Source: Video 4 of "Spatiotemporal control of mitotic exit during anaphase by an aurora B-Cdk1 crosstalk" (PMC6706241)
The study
The authors film dividing Drosophila, mouse and human cells and use drugs, RNAi and mutants to test how Cyclin B1, the partner that activates the kinase Cdk1, and the kinase Aurora B relate to the timing of mitotic exit.

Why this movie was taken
It follows Cyclin B1 in a primary tissue rather than a cultured line. The cells are adult Drosophila follicular epithelium in egg chambers dissected from the ovary and mounted live in gas-permeable oil; no drug treatment is mentioned. Cyclin B1 is GFP-tagged at its own gene (protein trap; green) and His2Av-mRFP marks histone, so chromatin (magenta). Three panels: left, merge; the other two are false-coloured (dark purple low, yellow-white high) and unlabelled; by matching to the merge, the middle appears to be Cyclin B1-GFP and the right His2Av-mRFP. Spinning-disc confocal, 60x, 1 µm z-steps, a stack every 30 s; the printed clock (min:sec) runs from 00:00 to 30:00. No scale bar is visible.

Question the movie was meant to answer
How do the amount and location of Cyclin B1 behave over time as follicle cells divide?

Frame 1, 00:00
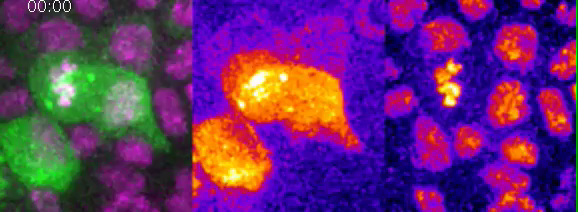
Follicle cells form the epithelial sheet around each egg chamber and divide asynchronously, so a single field samples several cell-cycle stages. Cyclin B1 builds up in G2 and activates Cdk1, which drives chromosome condensation and spindle assembly. From other work, once all kinetochores are attached, the checkpoint lets APC/C mark Cyclin B1 for proteasomal destruction, Cdk1 activity falls and the cell exits mitosis. Because the GFP sits on the endogenous protein, the signal reports when and where that loss occurs, and whether any Cyclin B1 persists into anaphase.

Only three cells here hold abundant Cyclin B1; their neighbours, with rounded interphase nuclei and little signal, are probably in G1 or S. One of the three is already in mitosis, probably prometaphase: its histone is compacted into an irregular, unaligned cluster, and Cyclin B1 is concentrated around the chromosomes and in two dots flanking them, likely the spindle poles. Cyclin B1 is still high, so destruction has not obviously begun. The cell beside it has a large nucleus with clumped chromatin and Cyclin B1 in both nucleus and cytoplasm, which suggests prophase. Their signals abut with no clear gap, and sister follicle cells can share cytoplasm through ring canals, but no canal is resolved. The third cell, with more Cyclin B1 in cytoplasm than nucleus, is probably in G2.

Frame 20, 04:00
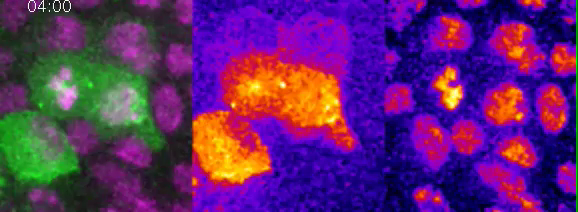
The mitotic cell is gathering its chromosomes toward a metaphase plate and has probably begun destroying Cyclin B1 before anaphase. Its histone cluster shortens and narrows between the two Cyclin B1 dots, which supports reading these as spindle poles, though the plate is still uneven. Cyclin B1 holds steady until about 02:00 and then fades, losing roughly a quarter of its starting level by 04:00, while the pole dots persist. The spindle and the cytoplasm dim in similar proportion, so the loss is cell-wide and is hard to explain by chromosome movement or a focus shift at the spindle alone. The adjacent cell and the G2-like cell stay bright, so bleaching is an unlikely cause. The simplest reading is that the checkpoint is being satisfied and APC/C is becoming active, with the sisters still together.

The adjacent cell keeps its large, clumped nucleus, consistent with prophase. One small Cyclin B1 focus sits on its side facing the mitotic cell, where it was already visible at 00:00, and further foci become clearer along the opposite nuclear edge, so its centrosomes may already be apart. Its Cyclin B1 does not visibly fall with its neighbour's, so any cytoplasmic connection has not equalised them. The third cell still keeps Cyclin B1 mostly out of its nucleus, as expected in G2.

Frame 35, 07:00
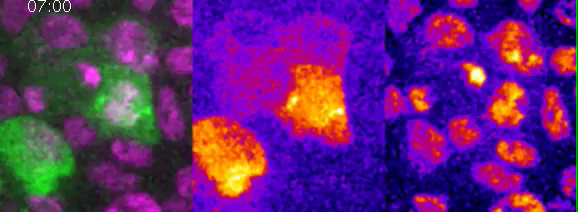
The mitotic cell has crossed into anaphase, and its Cyclin B1 loss spans that transition. By 05:00, with the histone still in one plate, the cell has lost a little under half of its Cyclin B1, from the spindle most steeply. At 05:30 the chromatin stretches along the pole axis, probably the first sign of separation, and the pole dots are gone. By 06:00 the sisters have clearly separated, so cohesin was probably cleaved by separase around 05:00 to 05:30, as APC/C also removes securin. A diffuse pool of roughly two fifths of the starting Cyclin B1 remains at 06:00 and falls to under a third by 07:00 as the chromatin masses move apart and compact. Destruction therefore appears to continue in anaphase. Whether the remaining pool is enough to sustain Cdk1 activity cannot be read from its brightness.

The adjacent cell stays bright right up to the shared boundary, so destruction is confined to the cell exiting mitosis. Its Cyclin B1 foci are now distinct on opposite sides of the condensing nucleus, probably separated centrosomes in late prophase. The focus on the near side survives the first cell's loss, so it belongs to this cell. The third cell still looks G2-like.

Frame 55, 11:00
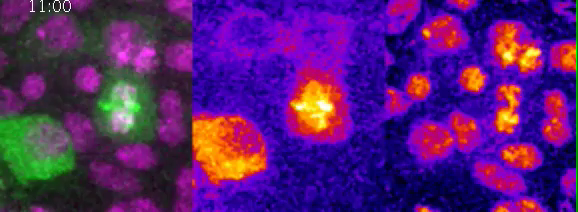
The second cell has moved from prophase into prometaphase and is forming its spindle, and its Cyclin B1 is being redistributed rather than lost. From about 09:30 to 10:30 Cyclin B1 concentrates steeply over the former nucleus while the cytoplasm dims slightly and the whole-cell signal barely changes, so the nuclear envelope has probably become permeable around then. By 11:00 the cell has rounded up, and Cyclin B1 is strong on chromosomes and forms a bright band between the two pole foci, now about a third closer together than at 07:00, probably along spindle microtubules. The histone has narrowed into a bar across the pole axis. Its two clumps lie beside that axis rather than toward the poles, so this is chromosome alignment, not anaphase.

The first cell's remaining Cyclin B1 is down to about a tenth of its starting level by 09:00 and near background by 10:00 to 10:30, extending its destruction well beyond anaphase onset. Its chromatin sets separate until about 09:00, then round, enlarge and dim from about 09:30 to 10:00, as expected for decondensation in re-forming nuclei. They also begin drawing back toward each other, probably as the spindle comes apart and the nuclei recentre in their daughter cells. The third cell still looks G2-like.

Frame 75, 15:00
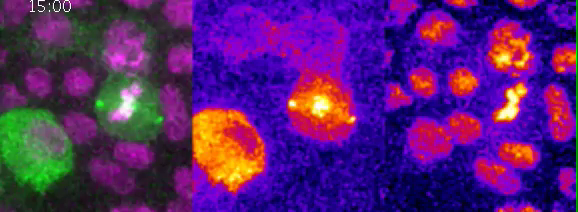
The second cell has built a bipolar spindle and gathered its chromosomes into a compact, still uneven plate, so it is in late prometaphase or near metaphase. Its Cyclin B1-marked poles move apart mainly between 11:00 and 13:00, doubling their distance and ending near opposite sides of the cell, probably through motor-driven sliding and microtubule growth. The two histone clumps draw into one mass across the spindle, supporting the alignment reading; axis and plate then tilt together.

Cyclin B1 stays strong at the poles and strengthens at mid-plate until about 14:30, where the spindle axis crosses the chromosomes. That pool may lie at kinetochores: in human cells Mad1 recruits Cyclin B1 to unattached kinetochores and attachment releases it (PMC6446853). Its persistence on a nearly aligned plate means it could instead be on spindle microtubules or chromatin, and individual kinetochores are not resolved. The cytoplasm stays well above background and dims only slightly, so early destruction is possible but unproven. The sisters remain together.

The first cell's daughter nuclei stay near background in Cyclin B1, as expected if APC/C remains active. They keep enlarging and move closer together as they return to interphase. The third cell still looks G2-like.

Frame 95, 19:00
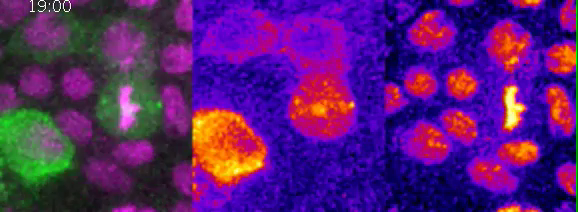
The second cell has aligned its chromosomes at metaphase and is now probably destroying Cyclin B1 with sister chromatids still together. By about 17:00 its chromosomes have straightened into one plate across the pole axis, although a small bulge remains to one side. Cyclin B1 fades in the cytoplasm and spindle, slowly at first and more clearly from about 17:30 to 19:00. The mid-plate pool drops most steeply after 18:00 and the poles dim, one more than the other, perhaps partly because of tilt or focus. The third cell stays bright, so bleaching alone is unlikely.

The likely cause is checkpoint silencing and APC/C activation. Loss at the mid-plate would fit release from attached kinetochores, though these remain unresolved. Well over half of the cell's Cyclin B1 is left, so degradation has started but not finished before anaphase, repeating the first cell's order.

The first cell's daughter nuclei, lying between the second cell and the G2-like cell, remain near background in Cyclin B1 with no sign of renewed accumulation. Two older interphase neighbours on the opposite side keep a faint cytoplasmic level that is low over their nuclei; it barely changes. The third cell still looks G2-like.

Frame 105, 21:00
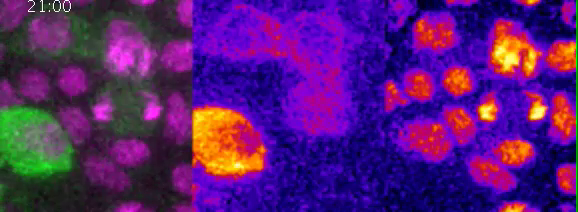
The second cell has entered anaphase, with Cyclin B1 loss spanning the transition as in the first cell. At 19:30 its sisters still share one plate while Cyclin B1 keeps fading; by 20:00 the mid-plate pool and poles have largely lost their enrichment and about half of the cell's Cyclin B1 is gone. The histone mass then looks rounder with a paler middle, perhaps the start of separation or a tilt; the first cell's chromatin stretched in a similar way just before its sisters parted. Two sets are distinct by 20:30, so cohesin has probably been cleaved, and they move farther apart by 21:00. Trailing strands on both sets suggest that the off-axis chromatin is also segregating.

A diffuse cytoplasmic Cyclin B1 pool remains at 20:30 and falls again by 21:00, so destruction probably continues in anaphase. The G2-like cell stays bright, which argues against bleaching.

Beside the dividing cell, histone at one of the older interphase neighbours becomes brighter and lobed without added Cyclin B1. The same site brightened and faded earlier, with a peak near 13:30 and a low at 19:00, so chromatin from another depth drifting into focus is likelier than mitotic entry. The first cell's daughters remain near background in Cyclin B1.

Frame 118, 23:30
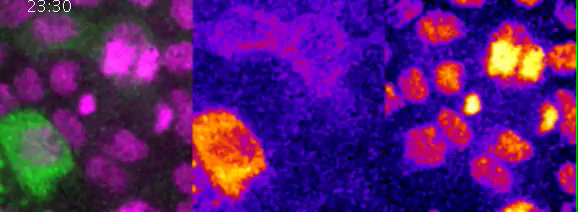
The second cell has gone from anaphase into early telophase, clearing its remaining Cyclin B1 as it goes. The diffuse cytoplasmic pool still seen at 21:00 fades through 22:00 and is near background by about 23:00, so destruction continues well after sister separation, as in the first cell. The older interphase neighbours keep their faint Cyclin B1 meanwhile, so bleaching or defocus is an unlikely cause. The chromatin sets keep moving apart until about 23:00 to 23:30, reaching about 1.7 times their 21:00 distance and slowing at the end, as expected when spindle elongation finishes. Their trailing strands are drawn in and each set becomes compact, with no clear decondensation yet. Falling Cdk1 activity probably also permits cytokinesis, but no furrow is resolved.

The G2-like cell stays bright and mostly nucleus-excluding. A Cyclin B1-filled extension at one end comes back from 21:30; it has come and gone since early in the movie, which favours cytoplasm moving in and out of focus over a lasting shape change.

The lobed histone beside the older neighbour resolves at 23:30 into two intense masses without added Cyclin B1, which still fits chromatin at another depth. Pyknosis is not excluded.

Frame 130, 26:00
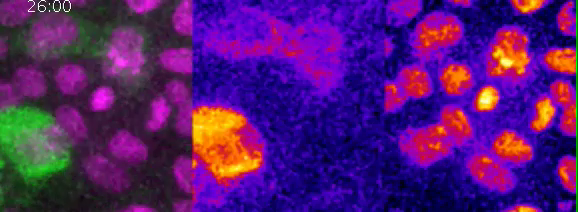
The second cell's daughters are leaving mitosis: their chromatin begins to decondense after Cyclin B1 has been cleared. Both histone masses stay compact until about 24:30, then grow, one remaining elongated and dimming slightly by 26:00 while the other rounds up. Cyclin B1 remains near background in both. This repeats the first cell's order, probably because phosphatases reverse Cdk1 phosphorylation and nuclear envelopes re-form, though no envelope is resolved. From about 24:30 the two masses also move back toward each other, closing about a sixth of their greatest distance by 26:00. The first cell's nuclei did the same, so this is probably part of mitotic exit, as the spindle comes apart and each nucleus recentres in its daughter cell; a change in tilt could contribute.

The first cell's daughters stay near background in Cyclin B1, while the older neighbours keep their faint cytoplasmic level. The two intense histone masses beside one of those neighbours fade mainly from 25:00 to 26:00, leaving an ordinary-looking nucleus there. Chromatin from another depth passing through focus now seems likelier than pyknosis.

The G2-like cell stays bright. Its extension disappears and returns between frames, favouring a focus effect. Cyclin B1 exclusion from its nucleus is fairly weak at 25:30 to 26:00, but no weaker than in its first frames, so nuclear import is not shown.

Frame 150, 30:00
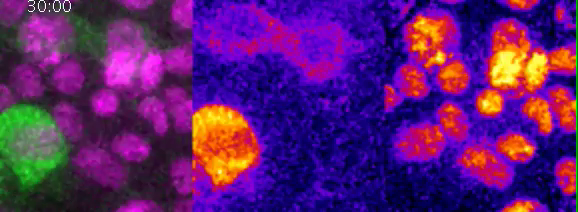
The second cell's daughters continue returning to interphase with Cyclin B1 still near background. Their chromatin decondenses gradually but unevenly: one nucleus becomes round and grows until about 28:00, then stays relatively compact and bright, while its elongated sister keeps spreading and dims further. Envelope re-formation is likely but not resolved. The two nuclei keep drawing together until about 28:30, ending at roughly 70% of their greatest separation, which fits nuclei settling into their daughter cells after the spindle is gone. Across both divisions, Cyclin B1 loss begins before the sisters separate and finishes after anaphase, so its destruction spans mitotic exit.

The first cell's daughters remain near background. The older interphase neighbours keep faint Cyclin B1 around their nuclei, more clearly ring-like in one, without a convincing rise. Two intense histone masses reappear beside that neighbour within 30 seconds and persist without added Cyclin B1. Such abrupt switching fits chromatin from another depth entering focus better than condensation or mitotic re-entry; it could lie in the contractile muscle sheath that surrounds each ovariole (PMC1526757), if that was left on, or in the germline beneath.

The G2-like cell remains bright and does not enter mitosis. Its nuclear Cyclin B1 contrast weakens briefly near 28:00 and recovers by 29:00 to 30:00, so there is no sustained import, and its chromatin has not visibly condensed.

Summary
Cyclin B1 activates Cdk1 to drive mitosis. From other work, APC/C-directed destruction of Cyclin B1 then lets cells exit. Two neighbouring follicle cells divide here. The first is in prometaphase at 00:00, dims from about 02:00 to 02:30, and separates its sisters between 05:00 and 06:00 while still losing Cyclin B1, which nears background by about 10:00. The second is in prophase at first. Its envelope probably becomes permeable between 09:30 and 10:30, it forms a metaphase plate by about 17:00, and its Cyclin B1 falls clearly from 17:30. Its sisters are distinct by 20:30, Cyclin B1 nears background by about 23:00, and chromatin decondenses after about 24:30. In both divisions the chromatin sets separate for about three minutes after they become distinct (to about 09:00 and 23:30), and the new nuclei then draw back toward each other as they decondense. A third, G2-like cell stays bright and does not divide.

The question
The movie answers this partly: clearly for the sequence, but for only two divisions and with brightness on a display scale rather than calibrated amounts. Cyclin B1 is abundant in cytoplasm before mitosis, then concentrates at the spindle, poles and chromosomes (00:00; second cell at 11:00 to 15:00). Loss begins while sisters are together (02:30 to 05:00; 17:30 to 19:30). When each cell's sisters begin to separate, about half of its Cyclin B1 remains, and a diffuse pool keeps falling through anaphase (06:00 to 09:00; 20:30 to 23:00). Daughters of both cells reach near background. The bright G2-like cell argues against bleaching as the main cause. The movie cannot show whether the anaphase pool keeps Cdk1 active or affects Aurora B or exit timing, because neither kinase activity is reported and nothing is perturbed.

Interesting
1. The two dividing cells abut without a clear Cyclin B1 gap at 00:00, yet enter anaphase about 15 minutes apart, with a sharp boundary at 07:00. If they are ring-canal sisters, destruction is controlled within each cell. The delay is clear; the connection is a guess. Mark ring canals with Pavarotti and photoactivate GFP in one cell.

2. Two older interphase neighbours share faint cytoplasmic Cyclin B1 that looks continuous between them (19:00, 30:00) and hardly changes in 30 minutes. They may be connected sisters at a matched cycle stage, although overlap could mimic this. Confidence is low to moderate. Combine a ring-canal marker with FUCCI reporters, and test whether bleaching one cell dims the other.

3. Mid-plate and pole Cyclin B1 loses its enrichment before the diffuse pool is gone in both cells (by 05:30 in the first, by about 20:00 in the second), and one pole of the second cell is brighter at 19:00. Local pools may be released or destroyed first. Confidence is moderate for the order and low for the asymmetry, which tilt could cause. Image with kinetochore and centrosome markers, with and without Mad1 or proteasome activity.

